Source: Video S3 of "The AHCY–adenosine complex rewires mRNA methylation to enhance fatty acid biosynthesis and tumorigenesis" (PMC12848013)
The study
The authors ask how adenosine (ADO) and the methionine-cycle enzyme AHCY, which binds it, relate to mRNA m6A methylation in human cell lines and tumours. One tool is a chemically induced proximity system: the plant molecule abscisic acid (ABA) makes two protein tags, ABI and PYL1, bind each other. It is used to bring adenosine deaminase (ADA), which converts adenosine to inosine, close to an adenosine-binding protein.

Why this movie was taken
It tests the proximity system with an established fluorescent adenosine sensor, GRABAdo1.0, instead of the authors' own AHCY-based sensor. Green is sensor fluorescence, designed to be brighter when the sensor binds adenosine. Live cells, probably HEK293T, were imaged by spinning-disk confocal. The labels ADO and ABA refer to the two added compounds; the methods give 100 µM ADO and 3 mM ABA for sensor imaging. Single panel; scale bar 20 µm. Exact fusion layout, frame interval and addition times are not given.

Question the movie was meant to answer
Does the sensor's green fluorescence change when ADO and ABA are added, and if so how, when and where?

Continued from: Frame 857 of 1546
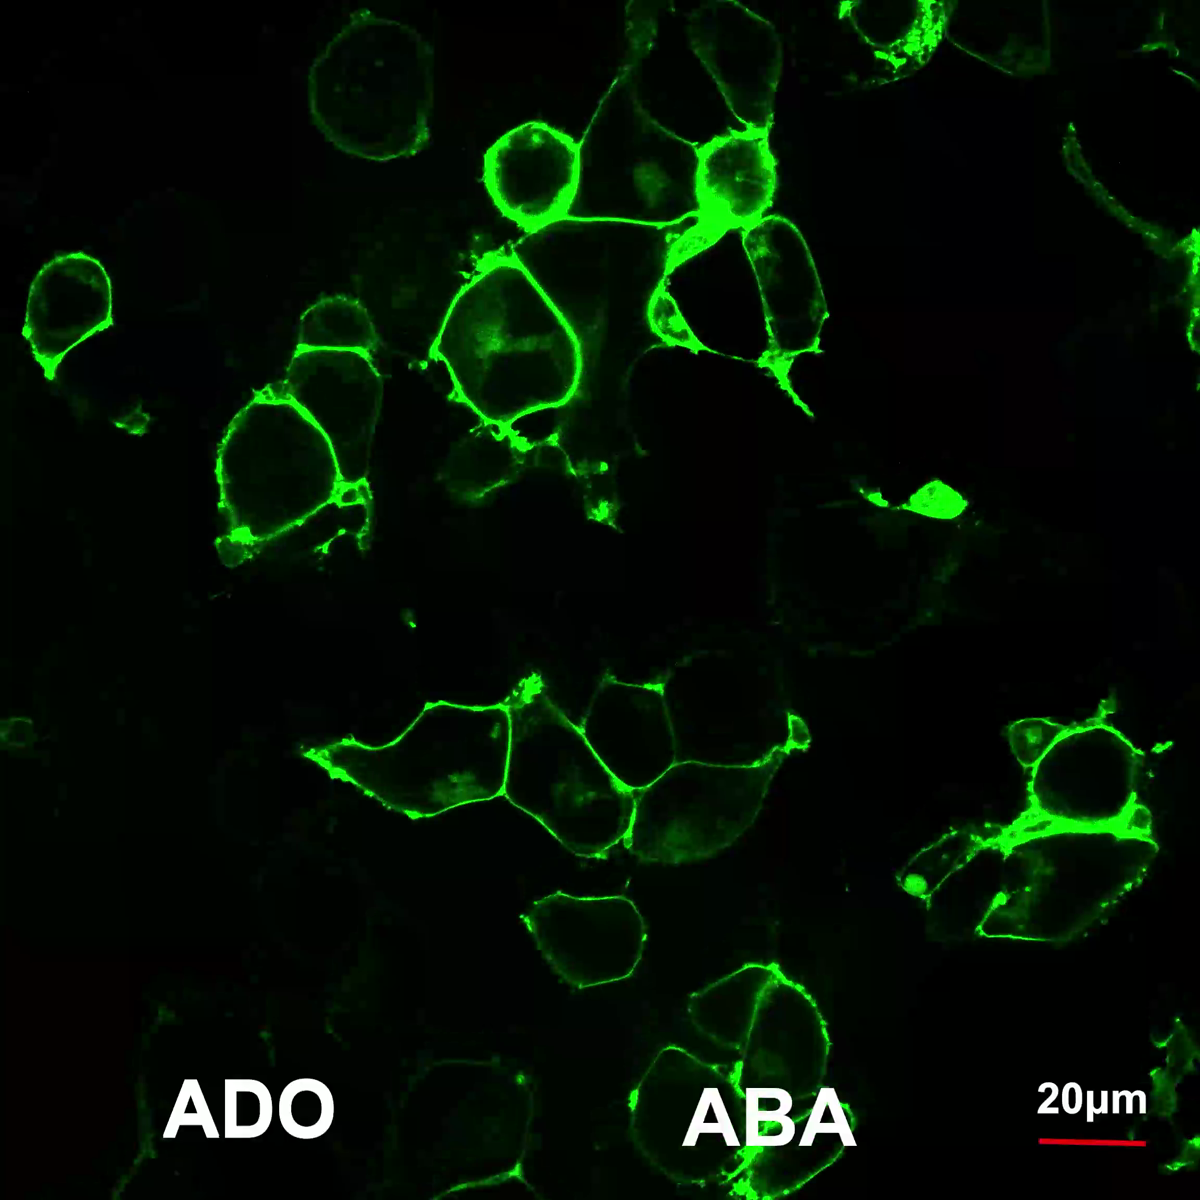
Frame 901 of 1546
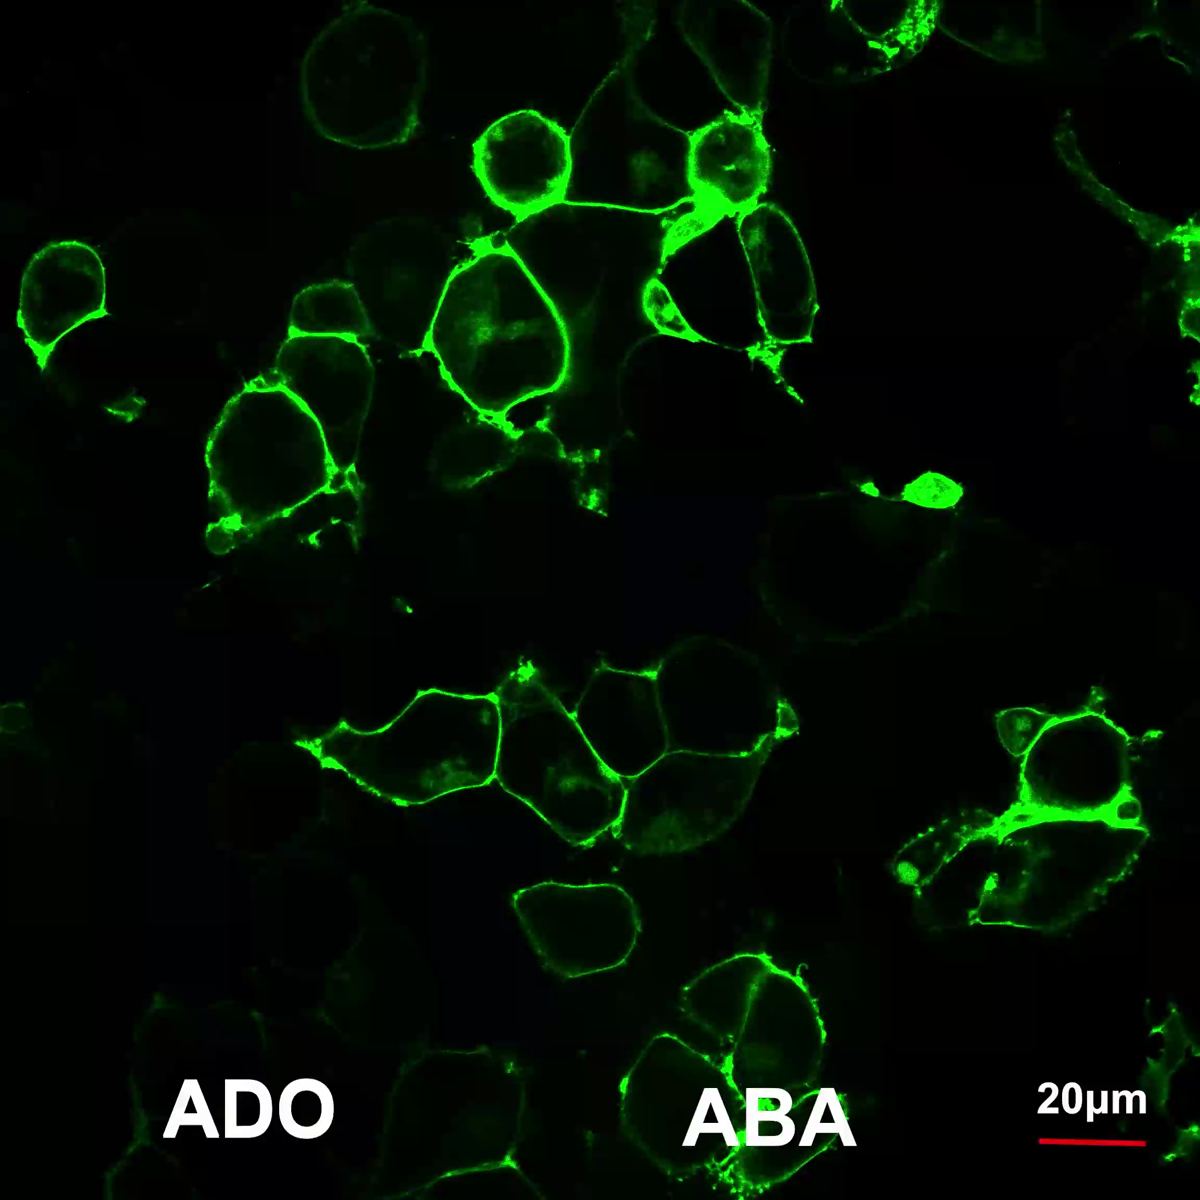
The cells still hold most of their adenosine-bound GRABAdo1.0 signal, but a small shared fall has begun. Rims slip by roughly a tenth from the level just after the jump, in weak expressors as well as strong ones, leaving them only slightly below where they stood before ABA. Adenosine leaving the receptor would dim all cells in this way, so this could be the first effect of recruited ADA. It is not yet separable from focus settling after the jolt, because part of the loss reverses the brightening seen then. Clipped rims could also hide some loss.

The section is certainly still changing. The faint cell beside the large polygonal cell returns as a rounded outline, and the right-hand cluster's thick contact resolves a small dark space. The strip below the left-hand pair separates into pieces again, so its join to their contact was not secure evidence of which cell owns it. The right-hand cluster's internal membrane also becomes more spotted, as expected if it moves through focus. The isolated cell below the middle cluster smooths its outline, probably through minor edge remodelling or section change. No shared rise in internal spots suggests receptor internalisation.

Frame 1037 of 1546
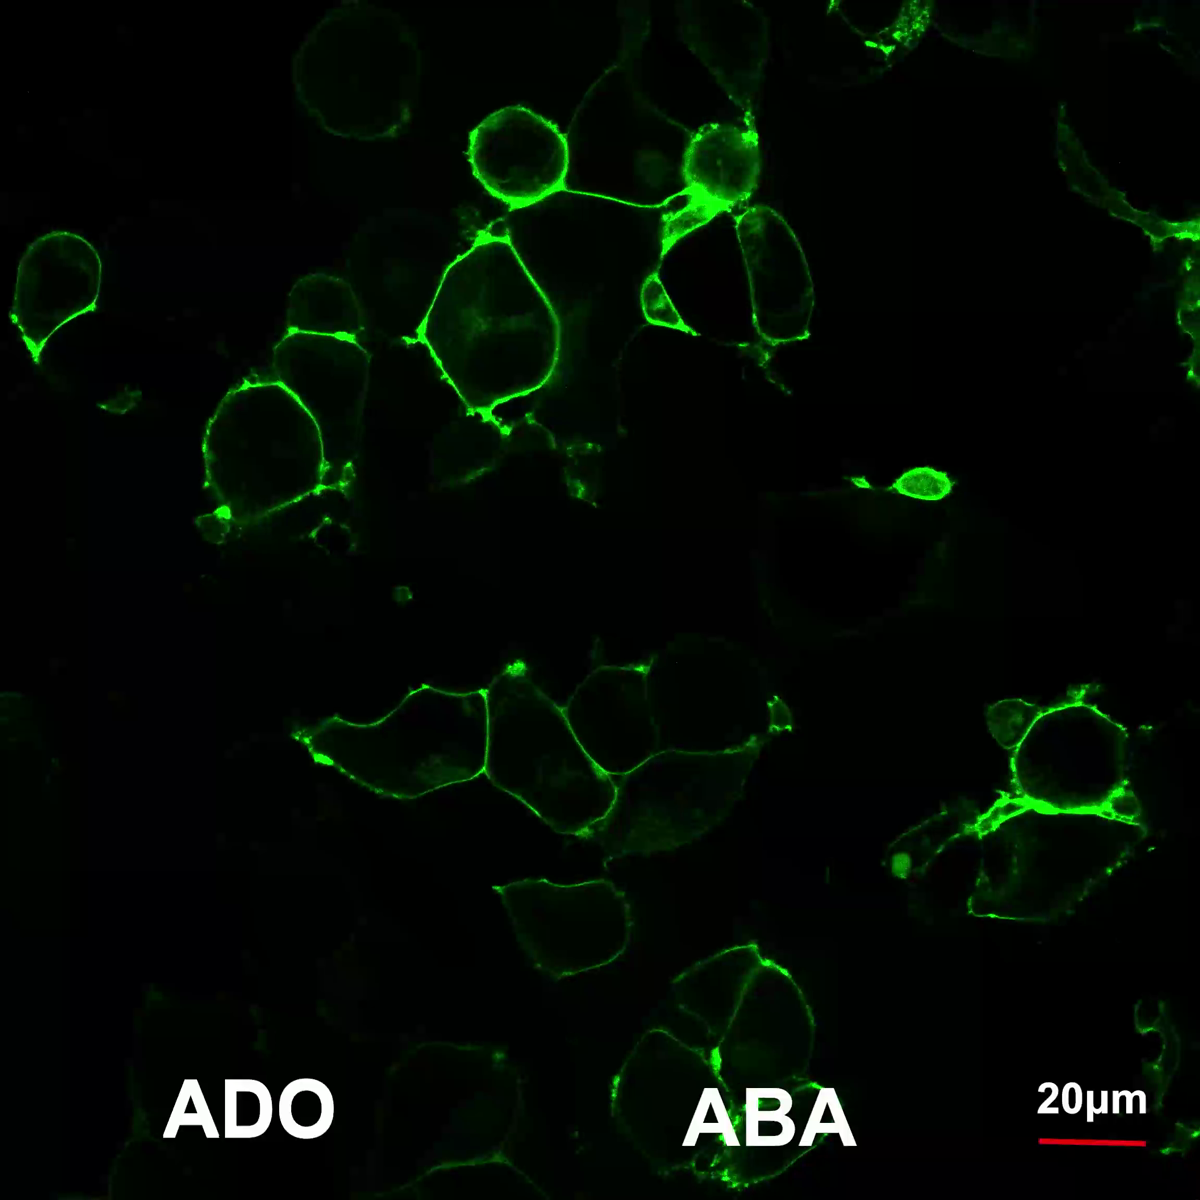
The cells now lose GRABAdo1.0 fluorescence together, clearly more than before ABA, which fits adenosine leaving the receptor. Strong rims thin, moderate and weak outlines sink, and the compact bright patch on the large faint cell resolves into a rim around a dimmer interior, so even clipped signal is falling. Less-clipped cells lose about two fifths of their signal since frame 901. That is about 5% every 15 frames, against 1–2% in the slow fading before ABA. The loss is mostly gradual, as expected if ABA slowly joins PYL1 to ABI and ADA then deaminates adenosine near the sensor.

That cause is not proven. The polygonal cell's internal patch dims too, so a general effect, such as acidification of the cell by millimolar ABA quenching the GFP, could contribute. Bleaching at the earlier rate cannot explain the acceleration. The section also drifts: the right-hand upper round cell loses its crisp rim as its interior becomes diffuse. Many rims remain sharp, however, so defocus alone is a poor explanation. Signal remains largely at the surface without a shared gain of vesicles, arguing against bulk internalisation.

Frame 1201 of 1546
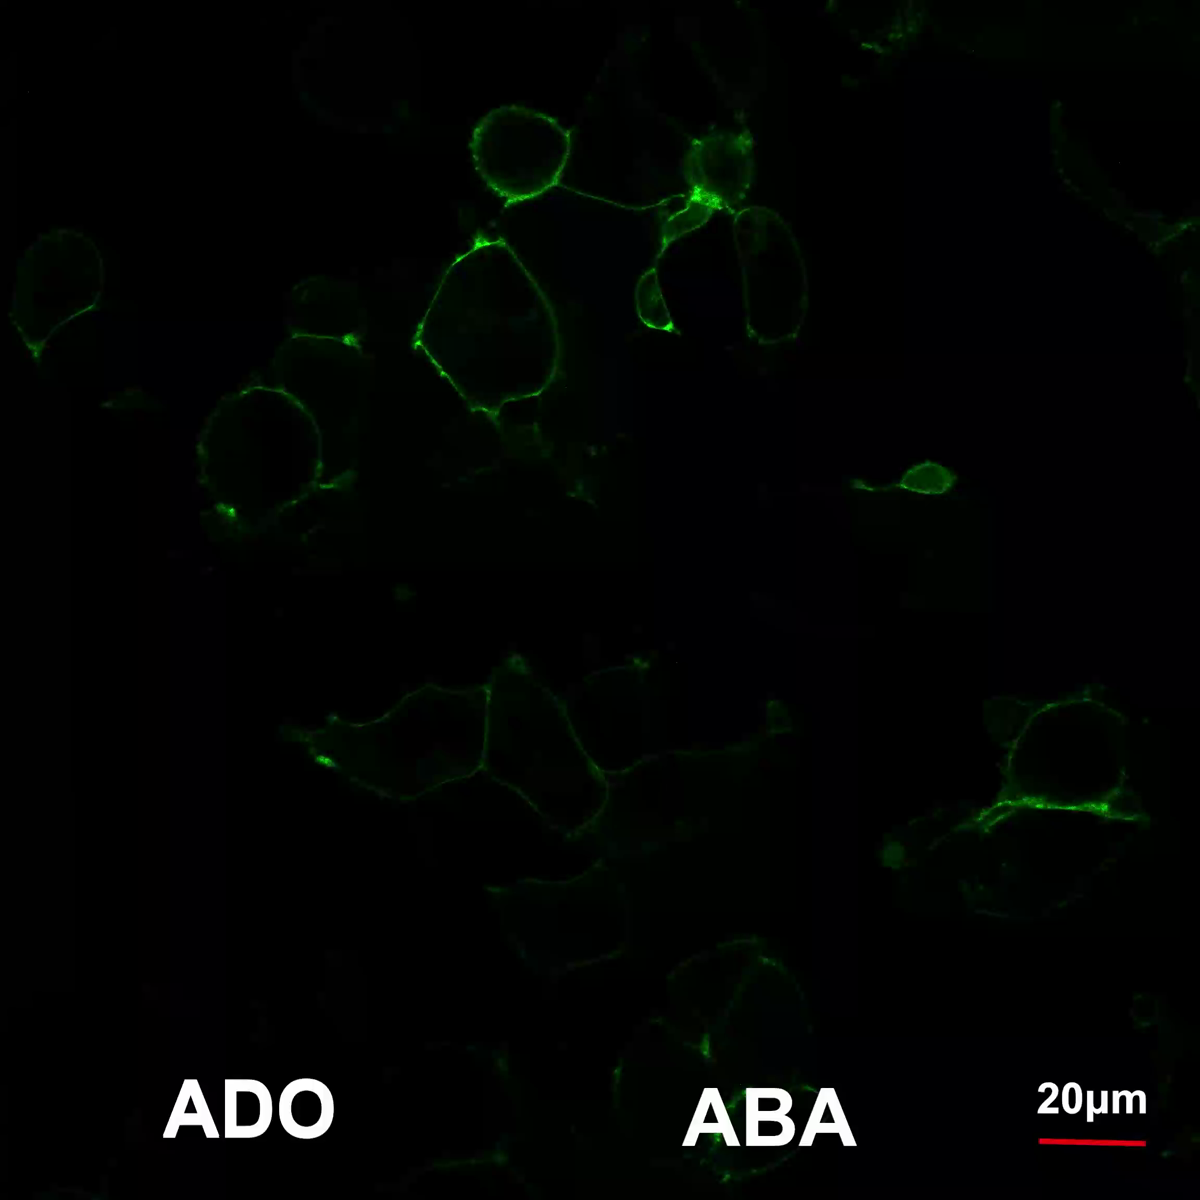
The cells now lose most of their remaining GRABAdo1.0 signal, and the fall steepens late in the interval: from about frame 1156 to 1201 less-clipped cells lose more than half of what was left. Strong and weak expressors dim together while keeping their positions and mostly sharp rims, so fading sensor explains this better than defocus or cell loss. Rims match the level before ADO at about frame 1160, then drop below it; by the end most are at about half of it or less, and weak outlines nearly vanish.

The delayed, accelerating loss fits adenosine depletion: a tight sensor stays nearly full until little ligand remains, then empties quickly. Simple bleaching usually slows as it proceeds, although clipping and unknown display scaling distort the curve. Recruited ADA is therefore a plausible cause, but acting only beside the receptor it would have to outpace resupply from the 100 µM outside, so depletion of the surrounding medium may be needed. Removing the added adenosine cannot, however, take the cells below rest. Loss of adenosine the cells release themselves, or a fall in sensor brightness itself, must contribute.

The polygonal cell's internal patch and the compact profile's interior fade too, keeping acid quenching or another general ABA effect open. No vesicles accumulate as surface signal falls, further weakening internalisation. Without an ABA-only or catalytically dead ADA control, the cause stays unproven.

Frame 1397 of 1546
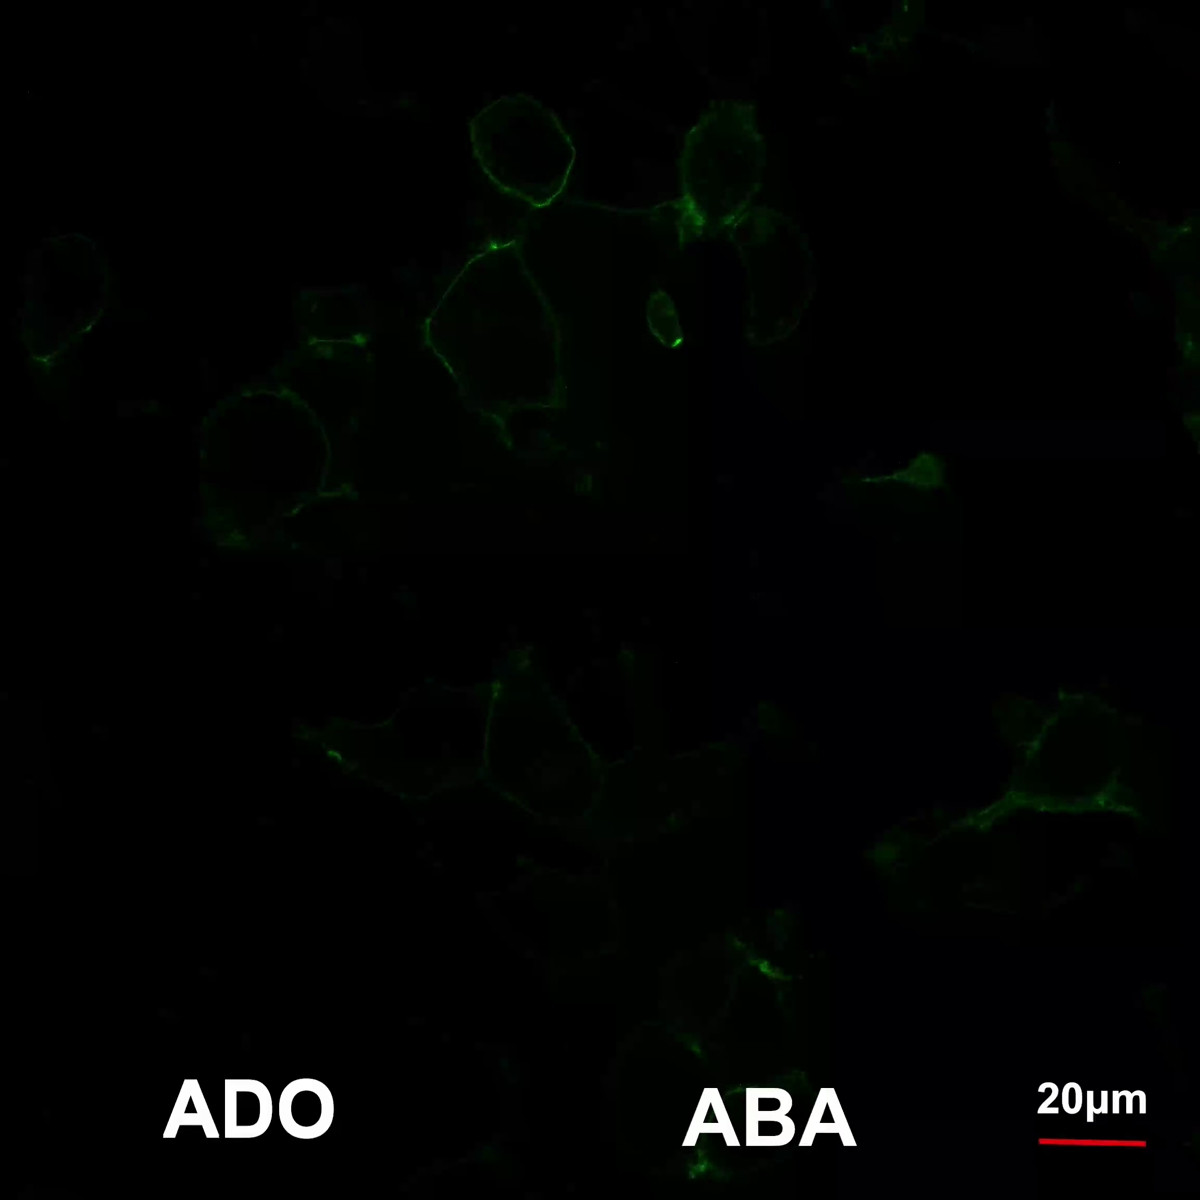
The cells keep losing GRABAdo1.0 signal, quickly at first and then more slowly toward a very dim floor. Strong and weak expressors fade together while their rims stay in place, consistent with the sensor emptying and then having little bound adenosine left to lose. However, the rims started this interval already below their level before ADO and fall to a fifth of it or less, so losing the added adenosine cannot explain it all. Removal of cell-released adenosine could contribute, but so could bleaching, ABA-related acid quenching or loss of surface sensor, and the compact stalked cell's diffuse interior signal fades as well. The display may cut off the dimmest signal, so the exact fraction is uncertain.

Late in the interval, near frame 1381, rims brighten abruptly but slightly in many cells, notably in the upper round and polygonal cells. The crescent-shaped profile has meanwhile become an isolated oval, and the neighbouring round cell looks larger. These abrupt, mixed changes fit a new optical section better than adenosine rebinding. They also suggest that some of the preceding dimness was focus loss, so the floor is not a clean measure of unbound sensor.

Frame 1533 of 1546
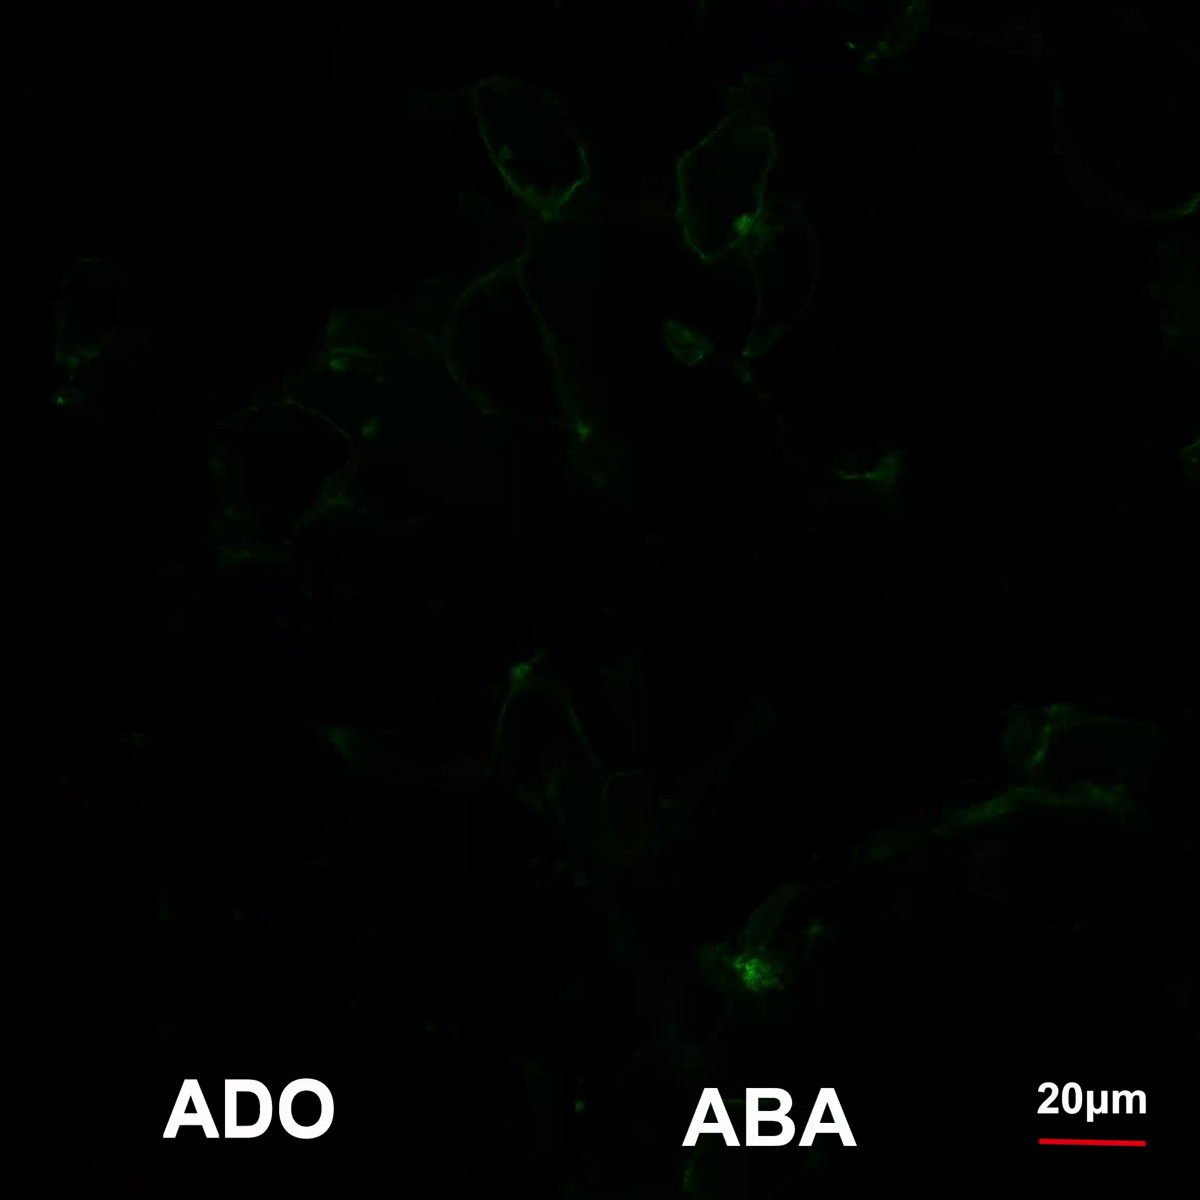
The cells end the movie with GRABAdo1.0 near its floor, with rims at about a fifth of their level before ADO. Surface outlines persist, signal drifts only slightly up and then down, and no lasting shared recovery appears. If adenosine loss emptied the sensor, the ligand is not returning to detectable levels. Bleaching or ABA-related quenching can also keep the signal low, so the final level does not measure adenosine.

One exception is the lowest cluster, where a contact swells into a ragged bright patch early on and then holds. Adenosine rebinding should brighten other cells too, so membrane folding, cell rounding or a new section is likelier. Cells also shift by different amounts: the far-left cell moves several micrometres while the right-hand cluster barely moves, suggesting real rearrangement. The upper round cell becomes pointed, the oval profile turns angular, and the compact stalked profile flattens into a thin remnant. The polygonal cell's far wall becomes a long straight line, much as at the start of the movie, so a return to a lower or higher section probably adds to the reshaping.

Overall, ADO gives a fast surface rise and ABA is followed by a gathering, broad loss that ends below rest. Recruited ADA is plausible, but causation needs controls.

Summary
GRABAdo1.0, built on an adenosine receptor, sits in the plasma membrane and brightens when adenosine binds from outside. At rest (frame 1) it traced thin rims, unevenly expressed between cells. The ADO label appeared at frame 91 without a response; at frame 106, the next acquired image, strong and weak expressors brightened together, as expected if 100 µM adenosine fills a high-affinity receptor. The cells then stayed well above rest to frame 853 but faded slowly, most losing a third or so overall, with one shared brightening of about a tenth near frame 721 that fits refocus or illumination. ABA was labelled at 853, and a 5 µm field jump at 856 complicated comparison. A small shared fall had begun by 901, was unmistakable by 1037 and three to six times faster than before ABA, and steepened after about 1156. Rims passed their level before ADO near 1160 and ended at about a fifth of it. Probably ABA joins PYL1 to ABI, bringing ADA near the sensor to convert adenosine to inosine, but neither recruitment nor inosine was seen. Each acquired image is held for about 15 frames and the interval is unknown, so these stages cannot be given in minutes.

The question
Yes, sensor fluorescence changes after both additions. After ADO it rises within one image step across the population, mainly at plasma membranes and cell contacts (compare 93 with 109). After ABA it falls across strong and weak expressors, slightly by 901 and then heavily (compare 829 with 1037, 1201 and 1533). The movie answers when and where clearly in outline, but clipped rims, focus shifts, unknown display scaling and the missing frame interval prevent exact sizes or rates. It answers the cause only partly: the loss fits recruited ADA, and its acceleration argues against bleaching alone, but ABA-related quenching and cell changes remain possible without ABA-only and inactive-ADA controls. In companion Video S2, a sensor with signal throughout the cytoplasm also rises after ADO, falls after ABA and ends below its start. That repeats the pattern, but would equally fit a general effect of ABA on GFP-based sensors. In Video S1, ADO alone gives a rise that persists, though with different imaging, so it is not a matched control.

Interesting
1. The cells end at about a fifth of their brightness before ADO (frame 1 versus 1533) and are already below it at 1201. Loss of added adenosine cannot explain this alone; removal of cell-released adenosine, bleaching, acidification, focus change or less surface sensor might. The dimming is clear, its cause uncertain. An adenosine-insensitive sensor mutant, pH-matched ABA and re-adding adenosine would separate these.

2. The loss starts gently and then accelerates (901–1201). A tight sensor could stay full until surrounding adenosine is nearly gone, which would mean bulk depletion rather than removal only beside the receptor. I am moderately confident of the timing but unsure of the mechanism, and the jump at 856 hides the exact onset. Measure adenosine and inosine in the medium, vary the ADO dose, and test continuous perfusion.

3. Cells reshape late: the upper round cell becomes pointed and the lowest cluster condenses to a ragged bright patch (1533). Millimolar ABA or long imaging could stress them, though the optical section also changes. My confidence is low to moderate. Use an independent membrane marker, z-stacks, a viability dye and vehicle controls.

